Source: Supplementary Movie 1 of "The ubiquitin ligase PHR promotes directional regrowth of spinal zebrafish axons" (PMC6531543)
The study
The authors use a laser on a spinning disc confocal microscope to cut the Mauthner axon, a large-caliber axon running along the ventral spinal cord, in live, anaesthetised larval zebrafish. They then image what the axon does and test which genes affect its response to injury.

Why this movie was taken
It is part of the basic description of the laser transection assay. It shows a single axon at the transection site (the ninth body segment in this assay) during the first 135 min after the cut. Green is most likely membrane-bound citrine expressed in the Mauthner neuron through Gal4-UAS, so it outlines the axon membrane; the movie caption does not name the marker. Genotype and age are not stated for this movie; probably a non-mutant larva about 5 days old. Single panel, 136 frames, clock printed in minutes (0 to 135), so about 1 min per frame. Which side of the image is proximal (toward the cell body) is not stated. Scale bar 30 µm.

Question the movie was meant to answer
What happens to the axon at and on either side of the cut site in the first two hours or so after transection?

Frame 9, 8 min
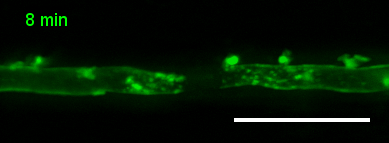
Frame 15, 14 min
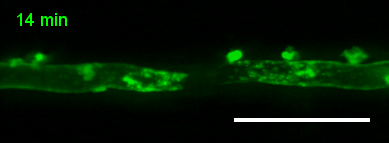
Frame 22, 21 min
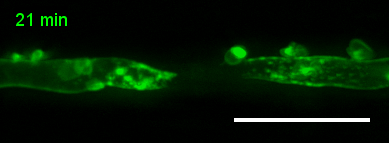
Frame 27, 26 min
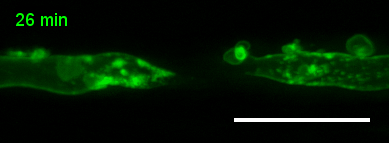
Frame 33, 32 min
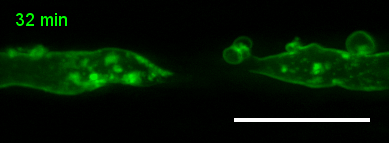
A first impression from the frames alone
Collaterals balloon almost together, and on one stump the nearest to the cut is last. Seen: dense bulbs form first, then thin-walled hollow lobes appear at the third and middle collaterals by about 16 min and at the nearest only by about 18 min. The distant collateral on the other side hollows by about 19 min. The intervening shaft swells far less. Established: injured neurites can swell through ion and water entry. Inference: the order does not fit a simple diffusive wave from the cut. Collaterals may be preferential blebbing sites because they lack myelin, have synaptic channels and membrane stores, or have weaker cortex. They may act as volume buffers for a sheathed shaft.

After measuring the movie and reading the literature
Cut nerve fibre and side branches swell together
In one filmed zebrafish nerve fibre, most visible side branches near a laser cut turn into hollow sacs about 14 to 24 minutes into the recording, but the main fibre widens in roughly the same minutes, so the branches do not look like special pressure buffers.

A zebrafish Mauthner axon was cut and its membrane filmed for two hours. The first reader saw side branches on both stumps balloon almost together, the nearest one last on one side, and proposed that branches buffer volume for a sheathed shaft that swells less.

What cannot be tested comes first. This is one axon in one movie with a membrane label. There is no cytosolic fill, calcium or osmotic test and no uncut illuminated axon, and no other movie of the paper covers the first hour by caption.

The balloons are real in most branches. Of six visible side structures, four become hollow, one spreads as a dim sheet and one shows no clear lumen up to frame 35. The two farther right branches change from about frames 14-17, the nearest shows a ring at frames 19-20, and the left ones change between frames 13 and 24.

'Nearest is last' holds on one of two stumps. On the other, the nearer branch leads. The late branch is hidden by a clipped bulb, its ring appears as the field jumps about 2 px, and it enlarges from the first frames. So the order says nothing firm about a signal from the cut.

'The shaft swells far less' is true only as an early fold change. Tracking worked at four of nine shaft positions and all four widen by frame 30. At x=328 the shaft goes from 20.6 px at frame 12 to 29.4 at frame 28 and 33.3 at frame 36. With round sections assumed, ten micrometres gains about 163 um3 by frame 28, against about 40-60 for the R3 balloon; the other balloons were not converted, so the total balance is open.

Some measurements go against a simple shared onset. At x=12 the rims part only from frames 19-20, though half-maximum width there rises earlier; x=115 widens less than x=70; the L2 footprint barely grows and R2 shrinks again.

My reading is general injury swelling of both stumps, conspicuous in branches because they are small and protrude (about 0.55). Water entry and a link to end closure are inference. Light damage and stump shortening may contribute.

The paper reports retraction and resealing; Fig. 1f shows unlabelled lobes at 1 h. The nearest paper I opened, a review of laser-cut mouse spinal axons, describes two-sided early responses but not ballooning branches. What remains new is a description in one axon.

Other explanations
1. Collaterals as preferential volume buffers (first reader). For: R3 has larger fold change, and lobes precede the largest shaft swelling. Against: 4 of 4 usable shaft positions widen within a few minutes, and 10 um of shaft gains more than R3. Total branch volume was not summed, so it is weakened and not excluded. Probability 0.10.
2. Laser or illumination damage along the field. For: most visible branches respond, and no uncut control exists. Against: the brightest puncta and bulbs lie near the cut, and R1 enlarges from frame 1. Probability 0.15, possibly contributing.
3. Stump shortening piles up membrane and axoplasm. For: tips retract and the shaft bulges. Against: R1 hollows although the shaft withdraws from it. Probability 0.12 as main cause.
4. A signal travelling out from the cut. For: on the left L1 precedes L2, and the x=12 rim widens late; R1 enlarges first. Against: R2 and R3 dome at nearly the same frames. It is compatible with general swelling. A real, general inverse order (nearest last) has probability about 0.04: it appears on 1 of 2 stumps only.

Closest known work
Nearest opened: PMC6588497 (passages), a review of in vivo laser cuts of mouse spinal axons. Same: both sides of a cut respond within minutes to hours, and branches affect the outcome. Differs: fragmentation and retraction, not ballooning of branches. Source PMC6531543 (opened): same assay, lobes visible in Fig. 1f and the movie but not described. PMC7508847 (opened for a few terms, a check, and its abstract): injury-induced axonal spheroids with calcium flux in cultured mouse axons; differs in culture and in tracking distal degeneration. PMC11581001 (abstract only): spheroids after zebrafish peripheral nerve injury. PMC5258718 (passages) and PMC8640457 (passages): Mauthner injury, nothing on early branch swelling in passages returned. PMC10050709: no match for swelling terms. Left as new: only the description of hollow lobes on Mauthner branches in the first half hour in one axon; my search covers open titles and abstracts.

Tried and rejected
Fixed-box areas and the first width measure were rejected because the axon drifts upward through the boxes; a check wrongly suggested shaft shrinkage. Drift from a check was rejected because its crop held the fixed scale bar, and was re-measured in a check. The a check footprint routine lost the shaft edge in many frames and was discarded, and its half-maximum widths are unusable in early frames at x=320, 327 and 332 (37.8-49.1 px) and at x=10 and 70 in frame 8. Rim tracking in a check is unreliable at x=80, 110, 120, 272, 382. R2 and L2 footprints after frame 22 were discarded. An R1 onset from dim-lobe area was rejected because bulb halo dominates it.

